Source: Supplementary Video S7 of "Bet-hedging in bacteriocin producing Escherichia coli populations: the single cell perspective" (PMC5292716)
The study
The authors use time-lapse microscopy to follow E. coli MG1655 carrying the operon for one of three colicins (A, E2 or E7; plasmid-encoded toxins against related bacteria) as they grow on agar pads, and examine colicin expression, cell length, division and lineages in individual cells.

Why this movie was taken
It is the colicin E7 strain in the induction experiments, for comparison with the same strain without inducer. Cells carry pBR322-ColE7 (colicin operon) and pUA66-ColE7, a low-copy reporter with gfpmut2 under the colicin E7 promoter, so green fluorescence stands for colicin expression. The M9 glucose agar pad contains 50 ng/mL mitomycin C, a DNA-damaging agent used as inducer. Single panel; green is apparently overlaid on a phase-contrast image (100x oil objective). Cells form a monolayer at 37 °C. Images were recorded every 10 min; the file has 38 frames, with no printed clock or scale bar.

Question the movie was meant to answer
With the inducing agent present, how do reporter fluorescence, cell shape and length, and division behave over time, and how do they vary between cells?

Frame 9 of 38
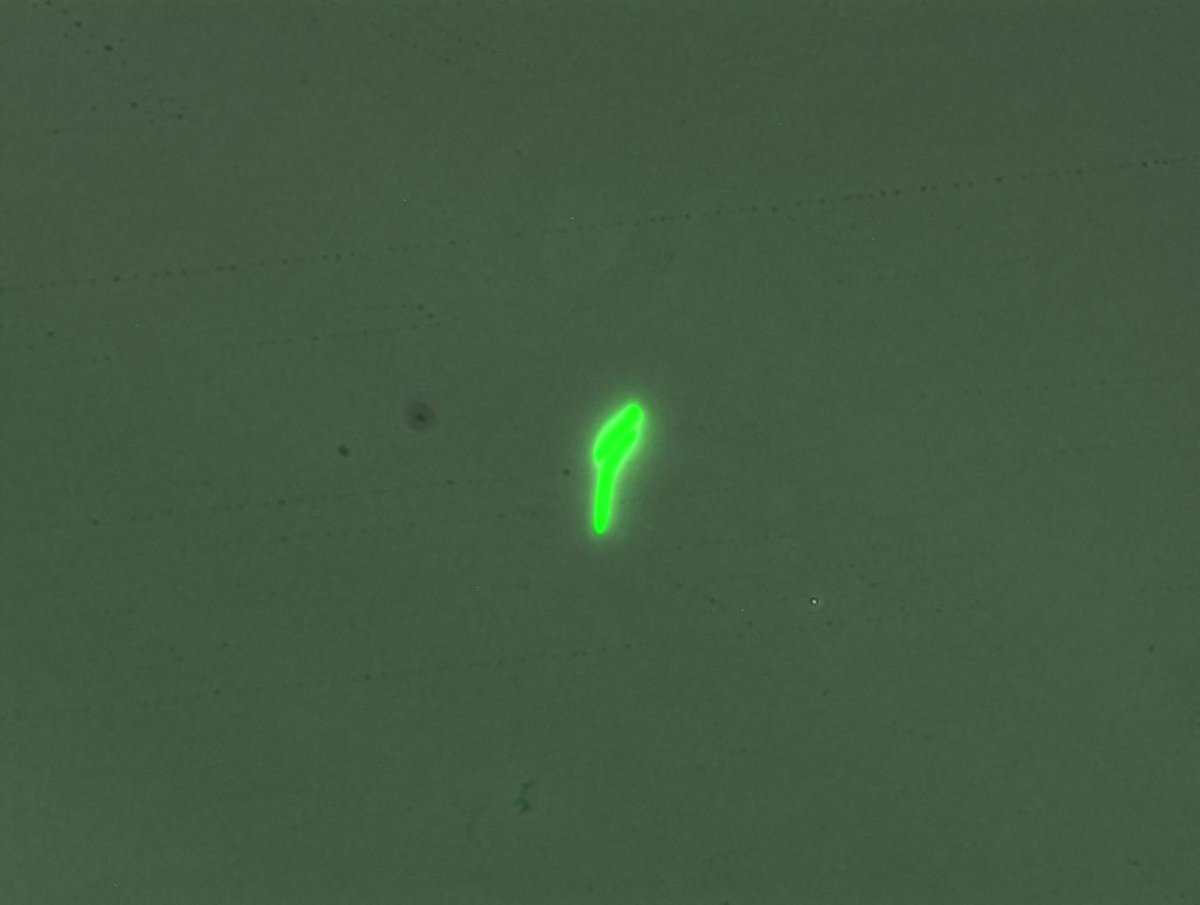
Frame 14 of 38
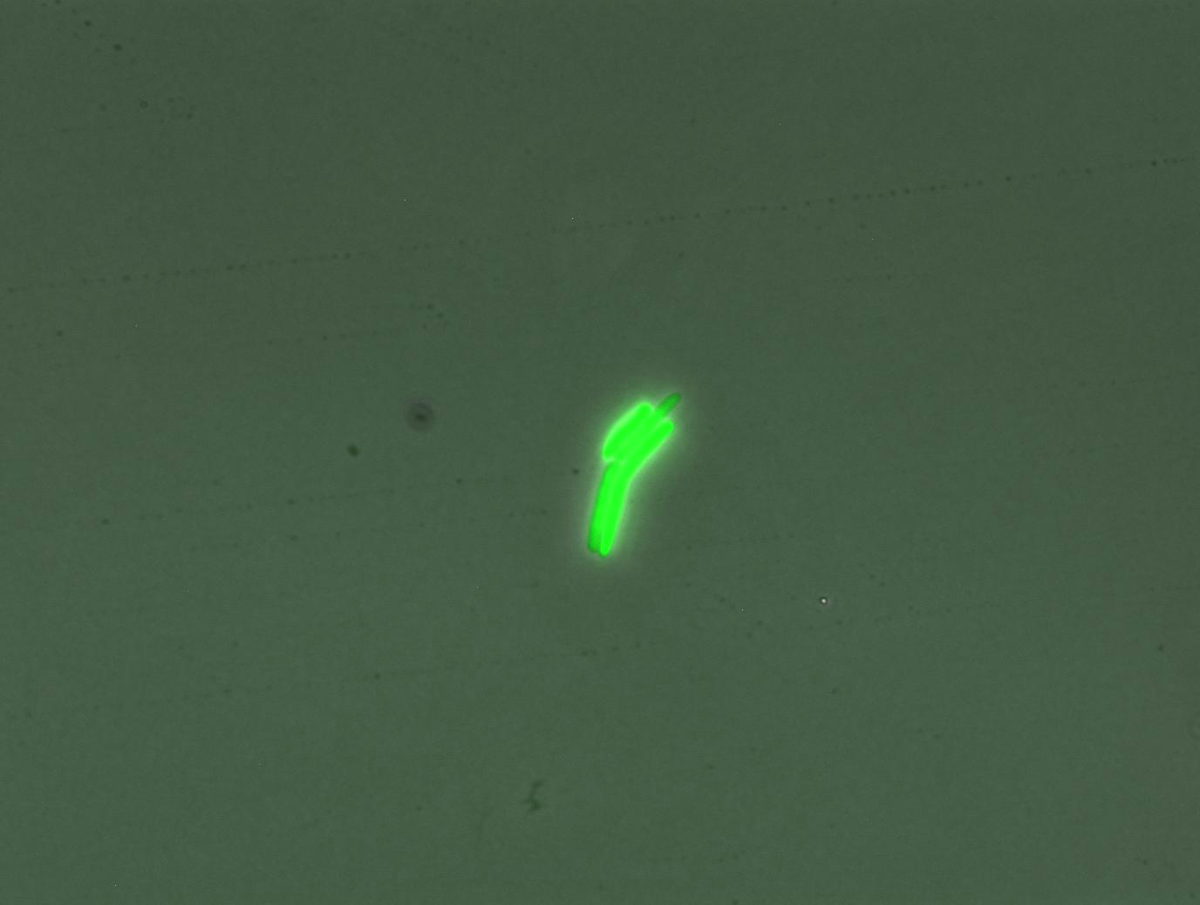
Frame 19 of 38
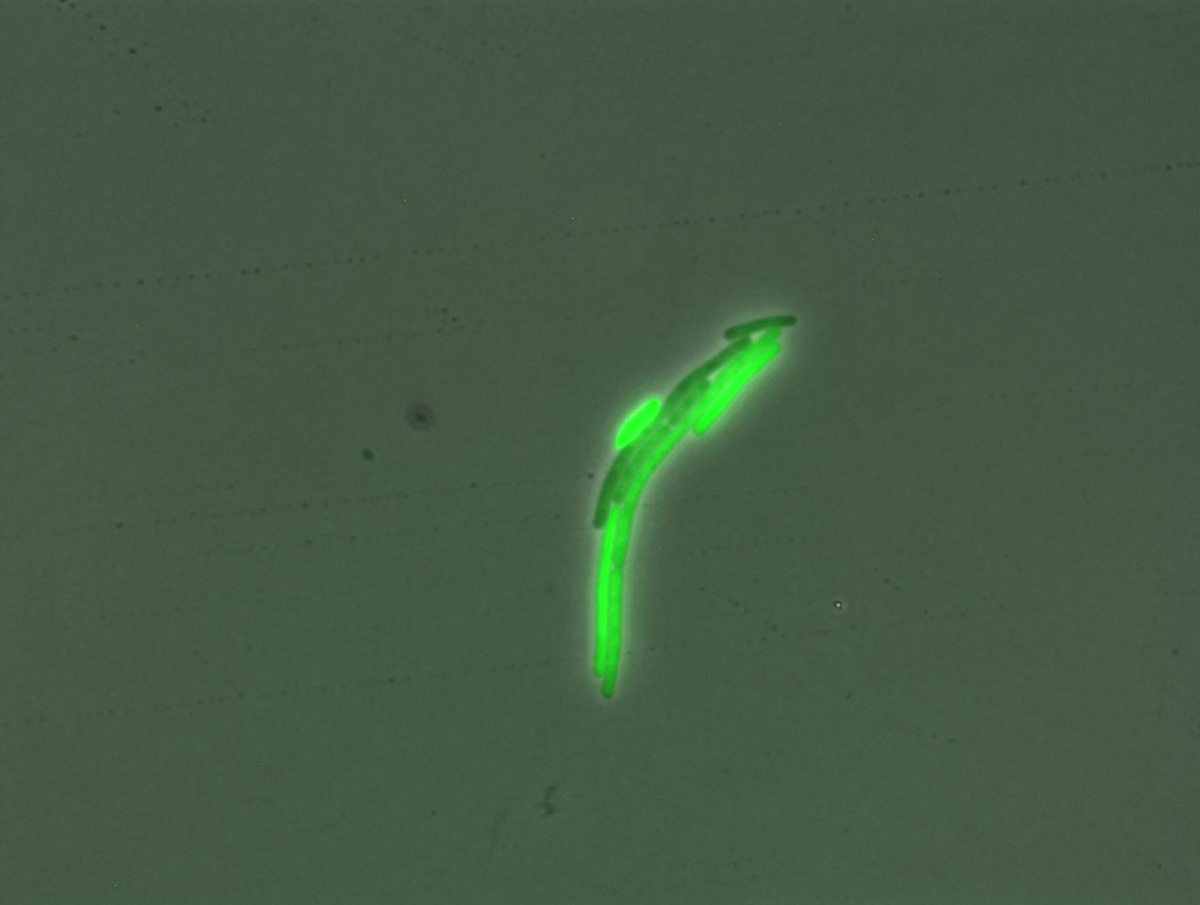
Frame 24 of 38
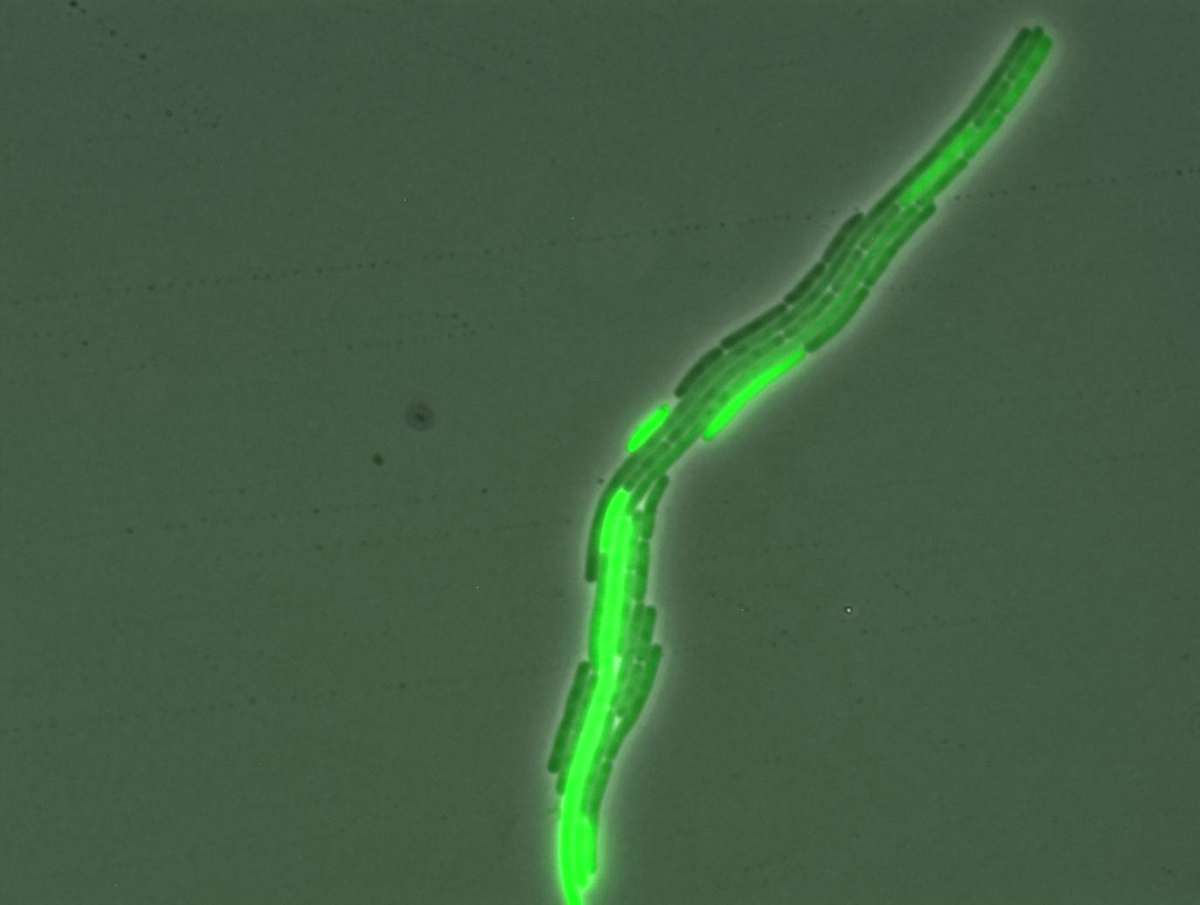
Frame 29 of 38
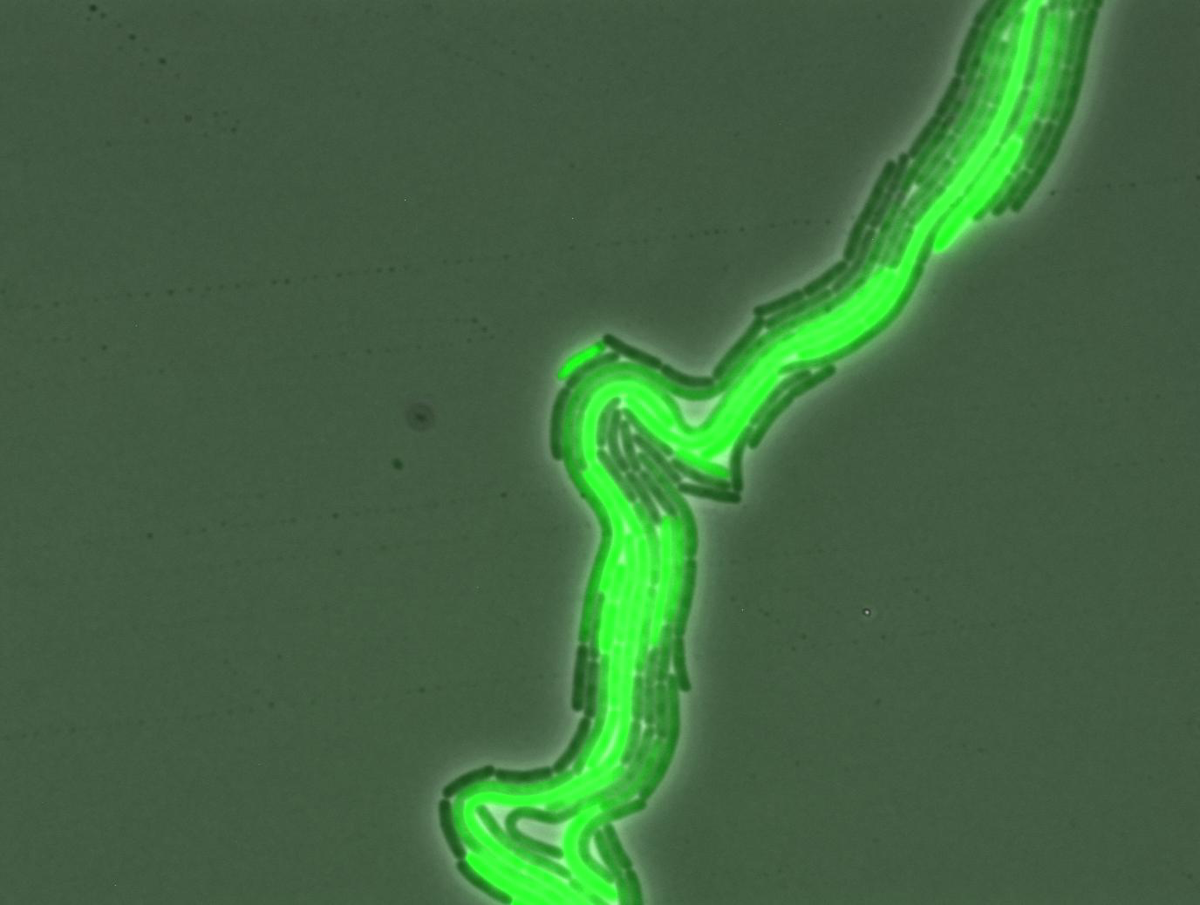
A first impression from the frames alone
A bright file fades within 10-20 min as the dim file beside it brightens, which seems too fast for dilution. Seen: in frames 17-18 the inner file of the pair is bright and the outer one dim. By frames 19-20 the outer file is bright and the inner one dim. Inference: at the measured doubling of about 28 min, growth alone would remove only about a fifth of a stable GFP in 10 min and about two fifths in 20 min, so a near-saturated cell should not become dim that quickly. Either the two files exchanged places by sliding or rolling, or the bright cell lost GFP by another route. The notes read this as induction plus dilution, but the fading half needs its own explanation. Frame 20 also has a darker, greyer background, so display scaling may exaggerate the fading.

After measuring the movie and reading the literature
Fading matches growth dilution; clipping made it look sudden
In one pair of bacterial files, the one that seemed to lose its green glow within 20 minutes dimmed no faster than growth would dilute a stable protein, while the long cell beside it made new green protein, so their brightness order reversed without the files changing places.

The first reader saw two parallel files of cells exchange brightness between frames 17 and 20 and argued that the fading was too fast for dilution. The exchange is real, in one pair of files. The argument about speed does not hold.

What cannot be tested comes first. The video is display-scaled and compressed, green is clipped, there is no second fluorophore, and frames are 10 min apart. The promoter state and the DNA-damage response are therefore inferred, not seen.

Do the files swap places? The phase image says no. The left filament grows 64, 84, 111, 134, 170, 213 px over frames 15-20, and the right tip stays lower from frame 16 to 20. A swap would need one cell to grow 1.7-fold in 10 min and lose a septum.

Is GFP lost? Green in the right file is heavily clipped until frame 17, which hides its earlier decline; fitted values of about 263 and 214 for frames 16 and 17 are extrapolated. In the measurable frames, 18 to 20, concentration falls to 0.67 (95% range 0.62-0.72) and growth predicts 0.61 (0.56-0.66). Total green is 1.10 times its start (0.98-1.25), so no loss beyond growth is needed. The protruding tip, which has no neighbour, fades to 0.70 by peak and 0.82 by row-integral, slower than dilution, and levels off in frame 21. Some synthesis may therefore continue. The lower green background of frame 20 does not create the trend.

What changes is the neighbour. The left filament's total green rises about 4.3-fold over frames 17-20 (3.7-5.2; partly clipped), so it is making new reporter. The eye sees a seesaw because one file dilutes while the other climbs past it. The fading file divides; the brightening one elongates undivided. By eye, the upper arm has a similar bright filament beside dimming, dividing cells.

Elsewhere, mean green in uninduced E7 cells (S3) fell from 54.7 to 13.4 as area rose six-fold and total green 1.5-fold over frames 1-11; later totals are noisy. S6 bundles fade at dividing ends by eye. The paired reversal was not measured in any other movie.

The paper reports lineages switching on and off, without a dilution estimate in the passages read. GFPmut2 is known to be stable and diluted by growth (PMC2377270). Staggered colicin switch-on (PMC4353708) and filamenting high-SOS cells beside dividing ones (PMC9136515) are known too.

Verdict: real observation, ordinary cause. In this pair, 'switching off' may be dilution of old GFP.

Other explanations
1. Files swapped by sliding or rolling: about 3%. Needs the 99-px bright cell of frame 18 to become 170 px in 10 min and lose its septum, and the 134-px filament to shrink to 125 px. Sub-10-min motion cannot be seen.
2. Active GFP loss (degradation, leakage, partial lysis) as the main cause: about 3%. Total green x1.10 (0.98-1.25); phase darkness kept. A small loss balanced by synthesis is not excluded.
3. Photobleaching as the main cause: about 2%. Total green of the right file is not falling; the neighbour brightens. The shrinking clipped patch of the short rod is weak evidence for some.
4. Display or exposure change in frame 20: a real background change, but the fade is present in frames 18-19.
5. Glow from the bright neighbour: handled by the two-cell fit; the neighbour-free tip also fades, more slowly.

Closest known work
Nearest: PMC2377270 (opened, passages): GFPmut2 is stable and lost by dilution as E. coli divide; same fluorophore and principle; differs in flow cytometry, an inducer-controlled gene and no DNA damage.
PMC5292716 (source, opened): same on/off switching along lineages; does not separate shut-off from dilution in the passages read.
PMC4353708 (opened, passages): colicin E2 operon single-cell time-lapse under mitomycin C, staggered switch-on; differs in plasmid and in scoring switch-on.
PMC9136515 (opened, passages): moderately induced lineages keep dividing, high-SOS cells filament and very few revert; differs in damage type and reporter.
PMC2994835 (search listing only, not opened): heterogeneous LexA-regulated gfp fusions.
Left as new: only the measurement that this pair's fade fits dilution; no new biology.

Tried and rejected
Raw green minus red in clipped cells: reads about 200 whatever the true level. Multiplying frame 20 by 23/14: would make the tip jump up then down. Short rod as a bleaching reference: its clipped patch shrinks from 975 to 460 px as neighbours dim, so it decides nothing. S3 totals past frame 11: too noisy. S4 as a measured control: its mask lost cells after about frame 37.

